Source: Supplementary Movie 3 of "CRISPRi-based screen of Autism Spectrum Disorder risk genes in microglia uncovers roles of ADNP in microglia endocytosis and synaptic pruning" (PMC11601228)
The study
The authors make microglia-like cells (iTF-Microglia) and neurons (iNeurons) from human induced pluripotent stem cells, grow them together, and develop a test of how microglia handle synaptic material, for use in CRISPRi knockdown screens.

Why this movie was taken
It is part of the characterisation of the coculture test. No gene knockdown or drug treatment is mentioned for it. Microglia carry a membrane-targeted fluorescent label (an Lck fusion), shown in gray. Neurons express synaptophysin, a presynaptic protein, fused to Gamillus, a green fluorescent protein that tolerates acid; this is shown in green. The neurons have no separate label. Single panel, live time-lapse, 31 frames. The frames shown have no printed clock or scale bar, and the frame interval and pixel size are not stated for this movie. Cocultures were generally used after three days together.

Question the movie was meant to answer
How do the microglia and their processes behave among the neurons over time, and what, if anything, happens to the green neuronal signal near or within them?

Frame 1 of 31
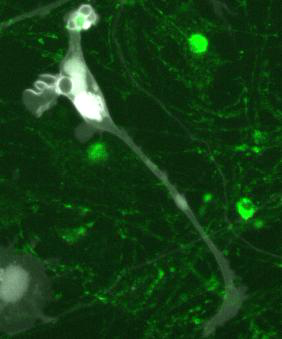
Human microglia share this dish with neurons whose synaptophysin-Gamillus marks synaptic vesicle membranes, seen as fine puncta strung along otherwise unlabelled neurites. Microglia survey such networks by extending actin-driven processes and ruffles; when receptors bind a target, membrane closes around it as a phagosome, which then acidifies and fuses with lysosomes. Because Gamillus tolerates acid, swallowed synaptophysin should stay visible until proteases destroy it, so the movie can test whether neuronal material enters the microglia and how long it lasts.

The central microglial cell is already polarised and active. Its Lck-labelled body sends a long process across the neurites to a broadened, probably exploratory ending. From its flank, thin sheets fold into ruffles and loops beside a large membrane-ringed compartment, which suggests macropinocytosis or phagocytic cup formation, although one frame cannot show whether the ring is sealed. The short opposite arm ends in a cluster of ringed vacuoles with Gamillus signal among them, probably earlier uptake, though material merely held at the surface could look similar. The intensely bright mass in the body is probably internal membrane, perhaps endolysosomal. Larger synaptophysin-positive spheres nearby, one just beyond the cell body, may be swollen or dying neuronal fragments and are candidate targets. A second, flatter microglial cell lies at the field's edge.

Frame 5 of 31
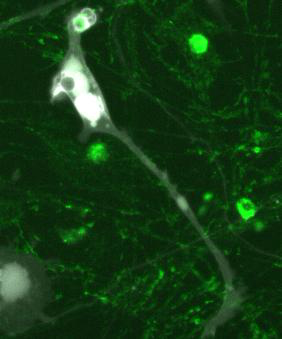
The microglial cell is rapidly probing its surroundings with actin-driven sheets, and this sheet withdraws without visibly capturing any synaptophysin. The folded flank lamella first spreads into a broad fan, then its edges lift into bright ruffles, where membrane is doubled or seen edge-on, and it collapses to a stub against the body. Probably branched actin growth gave way to disassembly and myosin-driven retraction. The smaller lobe facing the nearby synaptophysin-positive sphere also shrinks, and the sphere stays in place, so proximity alone has not triggered engulfment.

The ringed compartment outlasts the ruffles and keeps its size, which favours an already internal vacuole over the forming cup I suggested earlier. It holds no obvious Gamillus, so its contents could be fluid or unlabelled debris.

At the short arm's tip, the vacuoles rearrange and Gamillus becomes clearer inside one ringed compartment. This strengthens the case for earlier uptake, although a change in focus could contribute. The long process stays anchored, so remodelling is local.

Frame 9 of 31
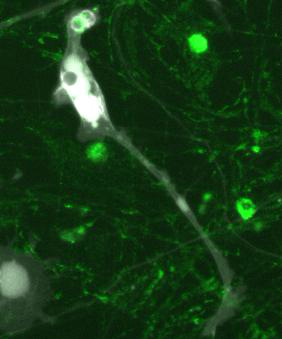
The microglial cell now shifts its protrusive activity toward the synaptophysin-positive sphere. The lobe that had shrunk grows back and spreads along the base of the long process, filling the concave margin with a thin lamella that nearly reaches the sphere by frame 9. Renewed branched actin growth, probably Rac-driven, would explain such steady widening. The sphere neither moves nor deforms, and no cup rises around it, so this could be directed sensing or simply another round of random probing.

Far from the body, the long process begins to concentrate membrane beside a much smaller target. Where it broadens, a small Lck-rich spot, faint at frame 5 and distinct by frames 8 and 9, forms just inside the edge next to a synaptophysin punctum. This could be an early engagement of a presynaptic bouton, although a fold or adhesion in the process would look similar.

On the flank, the bright ruffle flattens into a faint sheet and a small new ruffle appears on the opposite shoulder, so protrusion sites turn over independently. The ringed compartment stays intact and dark, further supporting an internal vacuole.

In the short arm's tip, Gamillus persists in one vacuole and now also shows around its neighbour. Vacuole rearrangement or focus could explain this as well as new uptake.

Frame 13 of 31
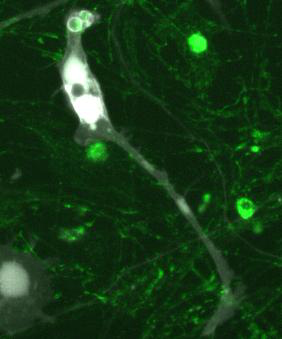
The microglial cell brings its lamella into apparent contact with the synaptophysin-positive sphere. The sheet at the base of the long process keeps advancing, and by frame 13 its edge curls along the sphere's near side with a brighter rim, as if membrane there is folding upward. This could be an early phagocytic cup, but the far side stays uncovered and the sphere neither moves nor deforms, so contact without commitment remains possible.

Along the long process, the Lck-rich spot brightens and closes on the synaptophysin punctum, roughly halving the gap between them, while the punctum stays still and keeps its Gamillus. Membrane gathering toward one small target fits the start of a local bite better than random ruffling.

The flank ruffle swells again, then collapses to a thin strand, probably a retraction fibre.

The dark vacuole travels from beside the flank deep into the body, lodging between two bright masses. This strongly supports an internal compartment, probably carried inward by microtubule motors or cytoplasmic flow. The smoother of these masses resembles the round one in the neighbouring microglial cell and could be a nucleus, so my earlier purely endolysosomal reading may be too simple.

The tip vacuoles shift again while retaining Gamillus, so any swallowed synaptophysin has not been cleared.

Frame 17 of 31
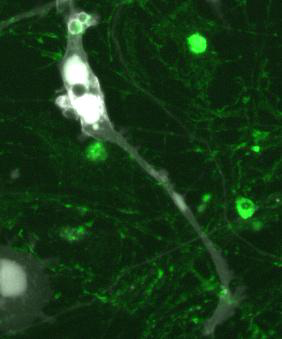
The microglial cell withdraws from the synaptophysin-positive sphere instead of engulfing it. The lamella's edge lifts into a bright scalloped ruffle at frame 14, then folds back toward the body over the next three frames, leaving the sphere in place, unwrapped and its Gamillus retained. The curled rim I read as a possible early cup was therefore more likely the start of ruffling and retraction; engagement of phagocytic receptors was perhaps too weak to sustain actin growth.

The long process instead stays engaged with its small target. Its Lck-rich spot brightens further and almost touches the synaptophysin punctum by frame 17, so this contact outlasts the one with the sphere.

As the lobe shrinks, the flank abruptly puts out a rounded sheet, which brightens and crumples into ring-like folds by frame 17. Such folds could close into macropinosomes, but no sealing is visible and they hold no obvious Gamillus. The dark vacuole remains lodged in the body.

At the short arm's tip, Gamillus fills the large vacuole more evenly, through content mixing or a focus change. A tiny synaptophysin punctum that rested just beyond this tip is gone from outside at frame 14, as Gamillus brightens in the tip's margin; it may have been taken up, or have left focus. A Lck-labelled sheet, probably from a neighbouring microglial cell, appears beside the tip at frame 17.

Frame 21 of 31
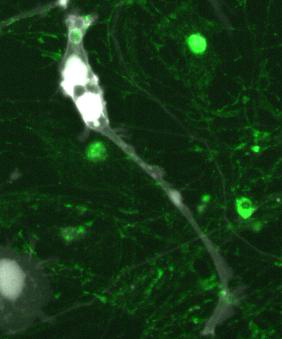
The microglial cell is now moving swallowed material inward. The Gamillus-filled vacuole in the short arm slides down the neck toward the body, slowly at first and faster in frames 20 and 21, covering most of its own diameter, while the tip spreads into a forked end. It stays round, Lck-rimmed and bright, so it is very probably a sealed phagosome, which strengthens the case for earlier uptake. A smaller vacuole with little Gamillus inside trails it, so the arm may be clearing several compartments at once. Dynein, which matters most for large phagosomes in macrophages (PMC5719076), probably hauls them toward the cell centre, though arm contraction could help. The lasting signal shows that the cargo is not yet degraded, but says little about acidity because Gamillus tolerates acid.

At the far end of the long process, the Lck-rich spot and the synaptophysin punctum come together as one by frame 21. The process has very probably wrapped or taken in this small piece, although overlap in depth cannot be excluded.

The crumpled flank ruffle condenses into a bright knob and is absorbed into the body outline. The dim compartment beside the dark vacuole becomes clearer; it was already there before this ruffle formed, so it did not come from it. Swellings in the long process creep toward the body. The synaptophysin-positive sphere remains untouched.

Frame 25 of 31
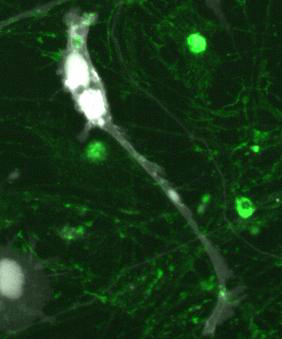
The phagosome carrying Gamillus-labelled cargo slows as it nears the neck's junction with the microglial cell body. It keeps its round, Lck-rimmed outline through frame 23; over the next two frames the rim becomes harder to see and the signal patchier. The total Gamillus signal barely changes, so this looks like tilting or a focus change in the thickening neck rather than cargo breakdown. The smaller, Gamillus-poor vacuole follows it into the neck and is lost from clear view after frame 23. Some Gamillus also remains at the forked tip, so only part of the signal there has moved inward.

On the long process, the captured or tightly held synaptophysin punctum and its Lck-rich spot now form a single compact body, brighter in Lck than before. In brain slices, microglia likewise nibble small pieces of presynaptic terminals without raising a phagocytic cup (PMC5964317). Whether the membrane here has sealed is not resolved.

The two dark vacuoles shrink between the bright masses, which draw slightly closer. Fluid-filled macropinosomes typically lose water and membrane as they mature, although squeezing or focus could contribute here.

Small blebs or ruffles come and go on the flank beside the upper mass, ring-like at frame 24, without evident Gamillus capture. A thin stub persists toward the synaptophysin-positive sphere, which remains unengulfed.

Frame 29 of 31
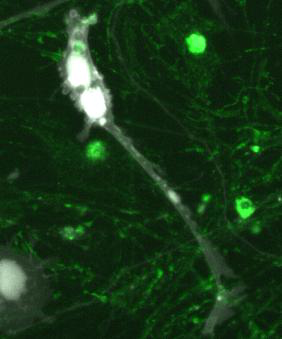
The microglial cell brings its phagosome to rest but keeps the cargo. The Gamillus-positive compartment advances about another half diameter, reaches the upper bright mass by frame 27 and then stops, and it looks round and ringed again by frames 27 to 29. It may be physically blocked by the crowded body or tethered among perinuclear organelles; fusion with lysosomes cannot be seen here. The Gamillus-poor vacuole is visible again behind it in the neck by frame 29.

At its far end, the long process carries its own Gamillus-positive spot. The spot, now compact and rich in Lck, leaves the place where the punctum had sat and shifts a short way toward the end of the process, while nearby neurites stay put. Such movement with the microglial membrane supports capture over a mere contact. Outward motion would suit a small cargo: in macrophages, small phagosomes often move both ways while large ones go steadily inward (PMC5719076).

The cell surface is more active around the body. Small Lck-ringed bulges appear beside the upper mass at frame 27, on both flanks near the lower one at frame 28, and are partly gone by frame 29. Their roundness and quick turnover suggest contractility-driven blebs, though small circular ruffles are possible. The nearby sphere remains unengulfed.

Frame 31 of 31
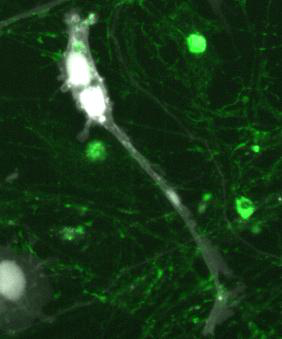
The microglial cell ends the movie holding Gamillus-positive cargo at two or more places. The phagosome stays at the neck against the upper bright mass, with the Gamillus-poor vacuole behind it. Its ring is less distinct by frame 31, but its Gamillus has fallen by only about a fifth since frame 1, close to the fading of the uneaten sphere beside the cell, so there is no evidence of digestion. Probably, crowding or perinuclear tethering still holds it there.

The compact spot on the long process keeps both Lck and Gamillus and pauses just beyond the site where the punctum was first contacted. It is the best candidate for uptake that happened during the movie, though sealing inside the cell is not shown.

One flank beside the lower mass calms, while a small Lck-ringed bulge beside the upper mass lengthens into a short looped knob, which fits a ruffle or short protrusion better than a simple bleb. Both bright masses now have smooth oval outlines, so two nuclei are possible, but the signal there is too bright to show internal texture and a membrane tag should not fill nuclei.

Overall, the movie supports inward transport of neuronal material swallowed earlier and probable capture of one small synaptophysin punctum by the long process, without clear degradation; the nearby sphere was probed and left.

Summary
Microglia sample a neuronal network with actin-driven sheets and processes, take hold of small synaptic pieces and move swallowed material in membrane-bound compartments. At frame 1, the central cell already carries Gamillus among vacuoles at its short arm's tip, so that capture came earlier. Its flank sheet ruffles and collapses by frame 5, while another lamella grows toward a synaptophysin-positive sphere, apparently touches it around frame 13 and folds back by frame 17. Probably the contact did not sustain phagocytic signalling.

Meanwhile, the long process gathers a Lck-rich spot beside a synaptophysin punctum (from about frame 5, distinct by frame 8). The two come together by frame 21, condense by frame 25 and then shift a short way along the process while nearby neurites stay still. This is probably a local capture.

A dark vacuole moves from the flank into the body by frame 13 and shrinks by frame 25, as maturing macropinosomes can. From about frame 16 to frame 27, a Lck-ringed Gamillus vacuole, very probably a phagosome, slides about two of its own diameters down the neck, perhaps hauled by dynein, with a smaller Gamillus-poor vacuole behind it. It then stays against the upper bright mass through frame 31. Some Gamillus remains at the tip. The frame interval is unknown, so speeds cannot be given.

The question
Largely. The microglial cell keeps one long process in place while rapidly remodelling sheets around its body (frames 1 to 17). Gamillus lies inside Lck-ringed vacuoles (frames 1, 9 and 17), and one moves toward the body (frames 16 to 27) and remains there at frame 31, which supports transport of internalised neuronal material. A small synaptophysin punctum beside the long process becomes joined to microglial membrane (frames 8 to 21) and later moves with it (frames 25 to 31), which fits capture during the movie, although sealing is not resolved. The neighbouring sphere is probed around frame 13 but stays unengulfed. The phagosome's Gamillus fades only slightly more than that of the uneaten sphere, so degradation is not shown. The origin of the tip cargo, whether synapses, other neurites or dying neurons, is unknown, and one cell cannot show typical behaviour.

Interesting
First, the small captured punctum moves outward along the long process (frames 25 to 31), whereas the large phagosome moves steadily toward the body (frames 17 to 27). In macrophages, small phagosomes often move both ways and large ones go persistently inward (PMC5719076), so cargo size could explain this. Confidence in the movements is good, in the cause low. A lysosome marker, surface quenching and z-stacks would test whether the punctum is truly inside.

Second, contact with the sphere ends in withdrawal (frames 13 to 17) while the long process keeps hold of the much smaller punctum. The sphere may lack "eat-me" signals, carry "don't-eat-me" signals such as CD47, or lie at another depth. In brain slices, microglia nibble small presynaptic pieces without a cup (PMC5964317), so size may also matter. I am fairly sure the sphere was not engulfed, but unsure why. Annexin V labelling, CD47 blockade and z-stacks would help.

Third, the central cell contains two bright ovals resembling the neighbour's single one (frames 25 and 31). It may be binucleate, through fusion or failed cytokinesis, or two cells may overlap. Confidence is low, because the signal there is saturated and Lck should not fill nuclei. A DNA dye with three-dimensional imaging would test this.

